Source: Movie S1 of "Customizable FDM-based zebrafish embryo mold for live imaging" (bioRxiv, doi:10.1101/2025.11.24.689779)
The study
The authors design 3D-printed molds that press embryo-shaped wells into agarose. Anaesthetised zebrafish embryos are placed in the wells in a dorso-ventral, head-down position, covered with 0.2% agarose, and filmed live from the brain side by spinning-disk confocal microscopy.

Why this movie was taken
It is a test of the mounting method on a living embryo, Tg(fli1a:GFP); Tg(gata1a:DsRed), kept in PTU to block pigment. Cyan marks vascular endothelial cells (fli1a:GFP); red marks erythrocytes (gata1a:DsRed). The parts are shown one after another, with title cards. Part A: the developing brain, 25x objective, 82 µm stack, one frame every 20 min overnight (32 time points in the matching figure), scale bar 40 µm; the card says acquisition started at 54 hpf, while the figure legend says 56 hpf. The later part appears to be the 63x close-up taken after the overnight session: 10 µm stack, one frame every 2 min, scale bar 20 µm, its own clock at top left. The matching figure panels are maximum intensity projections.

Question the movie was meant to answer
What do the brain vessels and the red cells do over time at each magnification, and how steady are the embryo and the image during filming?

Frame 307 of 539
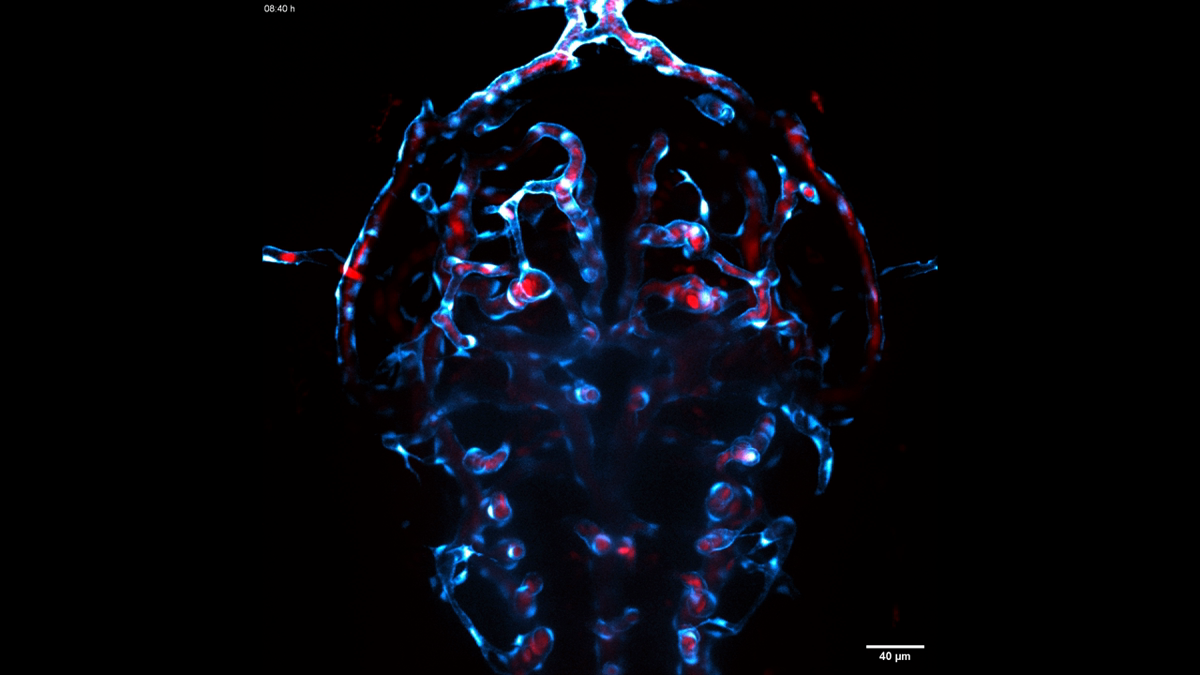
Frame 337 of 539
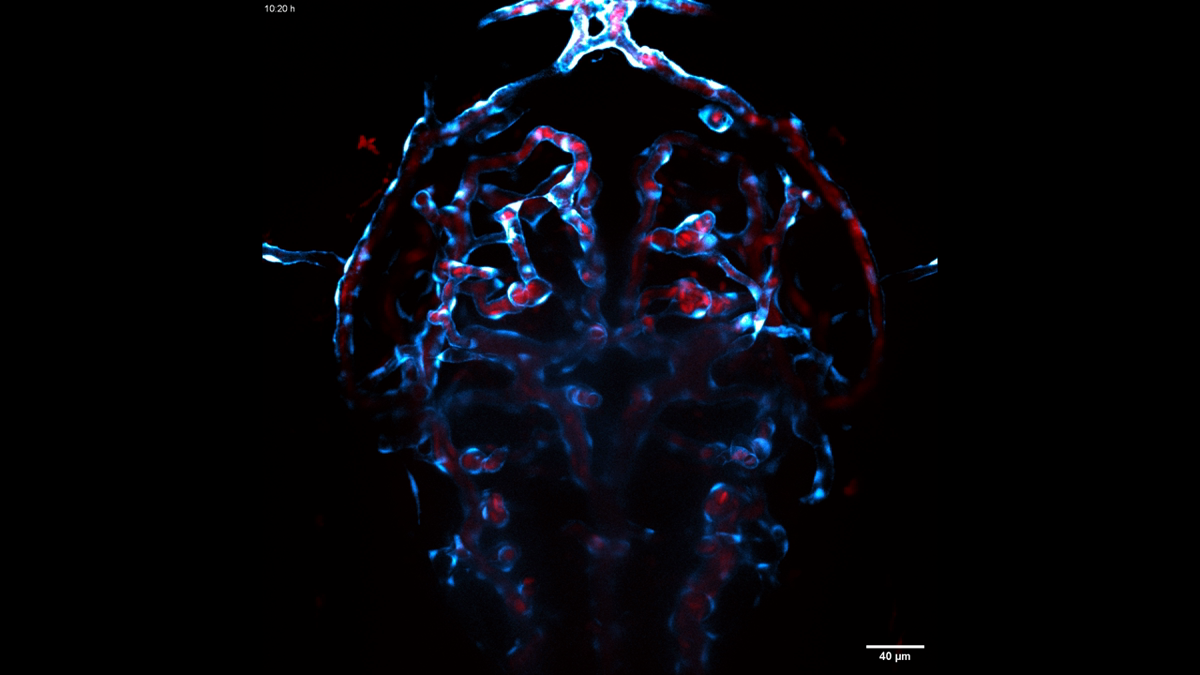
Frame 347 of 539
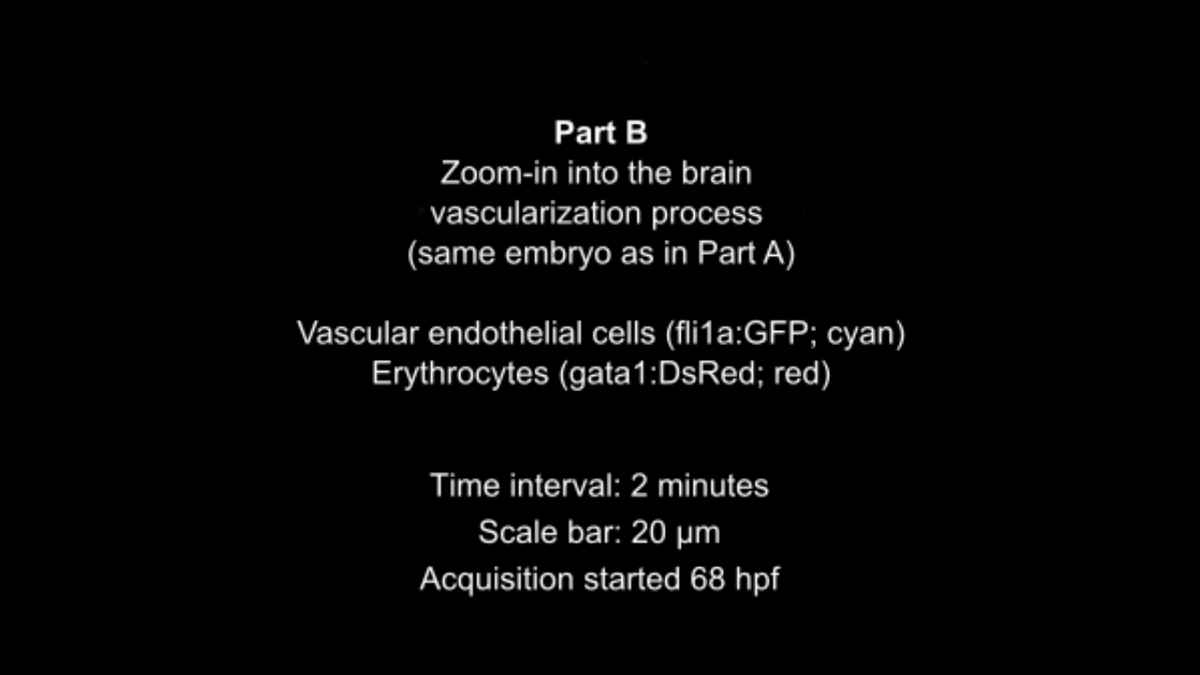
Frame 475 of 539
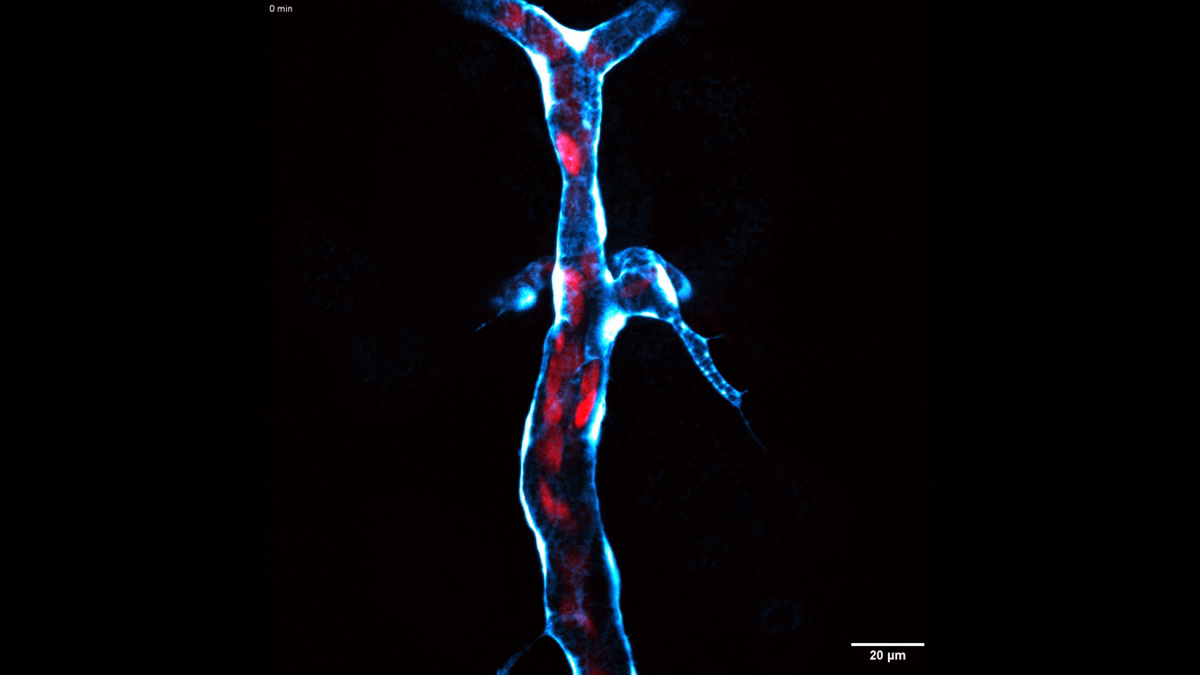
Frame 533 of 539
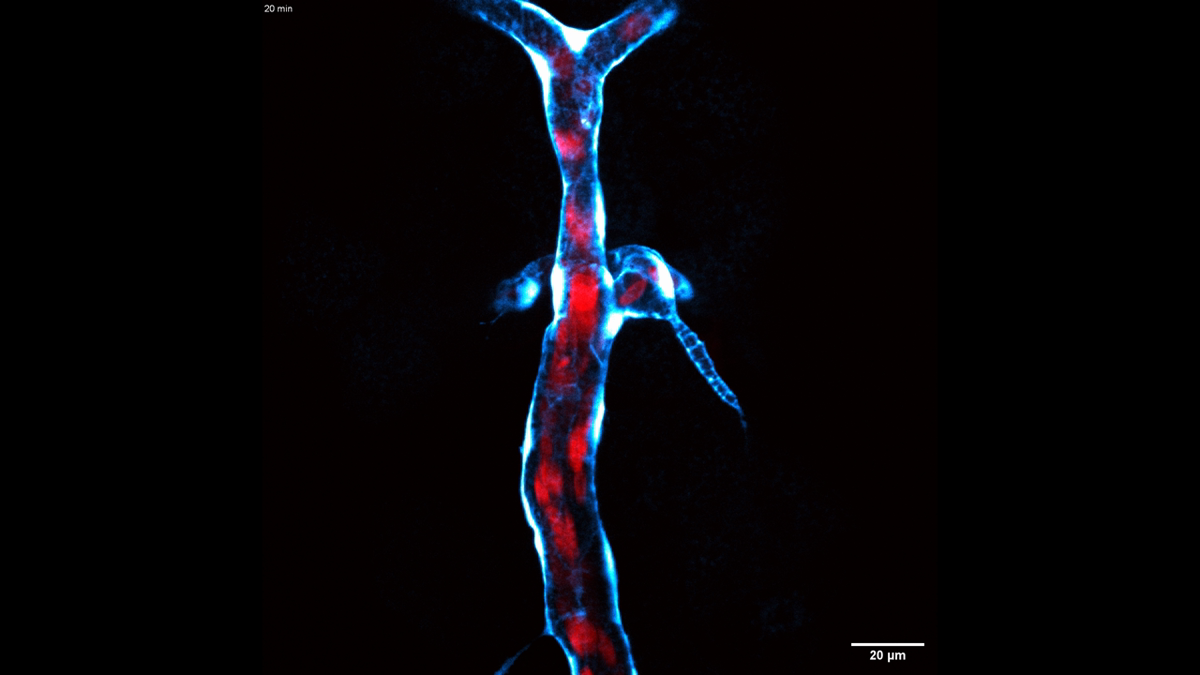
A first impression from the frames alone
Sprout reorganises its internal compartments within 20 min while barely advancing. Frames show several dark GFP-poor compartments at 0 min, one elongated distal chamber at 4-10 min, renewed subdivision at 14 min and small compartments again at 20 min. The sprout root and trunk walls stay put, so the change is local. Vacuole fusion, cord hollowing and pressure-driven membrane inflation are established routes to a lumen. A reversible or travelling chamber in a nearly stalled sprout suggests (inference) that lumen expansion is tried and reversed before a stable opening forms.

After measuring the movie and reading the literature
Dark chambers merge, shift and split in sprout
In one thin brain-vessel sprout of one zebrafish embryo (1 of 1 that could be followed, for 20 minutes), small dark compartments merged into one long chamber behind the tip, the widest part then lay closer to the parent vessel, and the compartments became small again, while the sprout did not grow longer.

The decisive tests are not available: there is no stack in depth, no membrane or junction marker, no plasma tracer and no second sprout. What follows is one sprout in one embryo, 11 images over 20 minutes.

A thin sprout leaves a side branch of the midline vessel, probably the basilar artery. It holds a row of GFP-poor compartments. The observation stands. Five small compartments at 0 min become one at 12 min and about six at 20 min; the largest grows from 17 to 53 µm² and falls to 20. The green channel, hardly saturated, repeats this at three of four cut-offs. The stills missed an order in space: dark area is centred 12 µm from the root at first, 18 µm at 6 min and 12 µm at 16 min. The outline takes part. Its widest time is 4 min near the tip, 10 min in the middle and 16 min closer to the base, and wider places are darker at six of six positions. Drift is at most 0.4 pixel, trunk width varies by under 1%, and the body front makes no net advance.

Some measurements limit the reading. Dark area is not conserved, rising by about 60% and falling again. It dips at 14 min, before the proximal chamber appears, so I do not see one chamber travel; one may empty while another fills. The proximal sprout moves sideways by about 1 µm, a side spike confuses one width position, and filopodium length gave no reliable link to the chamber. Twisting of a flattened sprout is unlikely, since both edges bulge outward in the middle, but only the stack could exclude it.

I infer fluid-filled compartments that fuse, fill, empty and divide, most likely vacuoles inside the cell, because bright cytoplasm is present in the neck in all 11 images. A pocket fed through an unresolved channel remains possible. Cause, pressure and lumen identity are untested. 'Tried and reversed before a stable opening' is therefore only partly supported: the reversal is seen once, the opening never.

Fig. 1I prints the first time point of this sprout with compartments visible, and the paper discusses only protrusions. The kind of behaviour is known: endothelial vacuoles fuse, grow, shrink and disappear (PMC3899873), a chamber near the tip joins the lumen in culture (PMC12304211), and isolated pockets come and go in rasip1 mutants (PMC8380458). What remains is the tip-to-base order in one brain sprout in vivo, which needs a tracer, a membrane marker and more sprouts.

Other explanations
1. Pressure-driven pocket or invaginating lumen joined to the circulation by an unresolved channel (about 25%). For: the sprout leaves a branch carrying red cells; such lumens collapse easily (PMC4610218); the rise in dark area suggests filling. Against: bright neck in 11 of 11 images; the first large chamber is distal. Absence of red signal in the sprout body does not exclude plasma. Tracer test not available.

2. Cord-hollowing pocket between two cells (about 10%). Junction test not available.

3. A flattened sprout twisting, or fixed compartments moving in depth (about 10%). For: proximal part shifts sideways about 1 µm; depth is lost in projection. Against: at 14-22 µm both edges move outward during the bulge, spike base stays in place, drift <=0.4 px, and the number of enclosed areas changes. The decisive test (the z-stack) is not available.

4. Separate events rather than a moving chamber: the distal chamber empties and another proximal one fills. This competes with the shift, not with the observation. The 14 min dip favours it slightly; 2 min spacing cannot decide.

5. Saturation, threshold or noise (about 2%). Against: green channel with 0-3% saturation repeats it at 3 of 4 levels.

6. Vacuolation caused by light, tricaine or PTU after overnight imaging. Cannot tell: no control.

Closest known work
Nearest opened: PMC3899873, a modelling paper that states endothelial vacuoles 'continuously fuse together, grow, shrink and disappear', citing Kamei 2006 and Wang 2010 (neither opened). This already covers merging and reversal. Left as new: only the order in space in one brain sprout (distal first, proximal 6-12 min later, then small again).

PMC12304211 (opened): on-chip sprouts; a large vacuole-like structure appears near the tip and then joins the proximal lumen, 9 times in 8 branches; lumen expansion precedes tip slowing. Same: distal-first chamber, little advance. Differs: culture; no break-up in the passages read.

PMC8380458 (opened): transient, tracer-negative intracellular pockets in rasip1 mutant zebrafish; wild type makes a continuous lumen within 30 min. Differs: mutant trunk vessels, with tracer and junction tests.

PMC4610218 (opened): unicellular lumens are unstable and re-inflate. Differs: trunk stalk cells.

PMC7603353 (opened): inverse blebs expand and retract under blood pressure. Differs: blebs of a lumen membrane.

PMC11841990 (opened): aquaporin water inflow and tip-cell volume. PMC12702683 (opened): brain tip-cell protrusions, little on lumen.

Gebala 2016 (PMC6485462): could not be opened.

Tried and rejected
Fixed volume shifted along the sprout (claim in my first draft): withdrawn. Dark area changes by about 60% and dips at 14 min.

Filopodium retraction opposite to distal swelling: rho -0.16 to -0.52 by threshold, and 4-10 of 10 time shifts do as well. Rejected.

Proximal-distal width anti-correlation (rho -0.78): a one-step circular shift gives -0.87, and the proximal width includes a side spike base. Not used as evidence.

Outline at threshold 140: breaks up. Green level 30: almost no dark area at 0, 2 and 14 min.

First trunk-width control (filled mask, 8-21 µm jumps): invalid; replaced by wall-to-wall width.

Blue column minimum in the sprout: the window leaves the narrowed body late. Volume from a round cross-section (419-496 µm³): assumes shape. Total fluorescence: walls saturated and colour-mapped. Part A: too coarse.

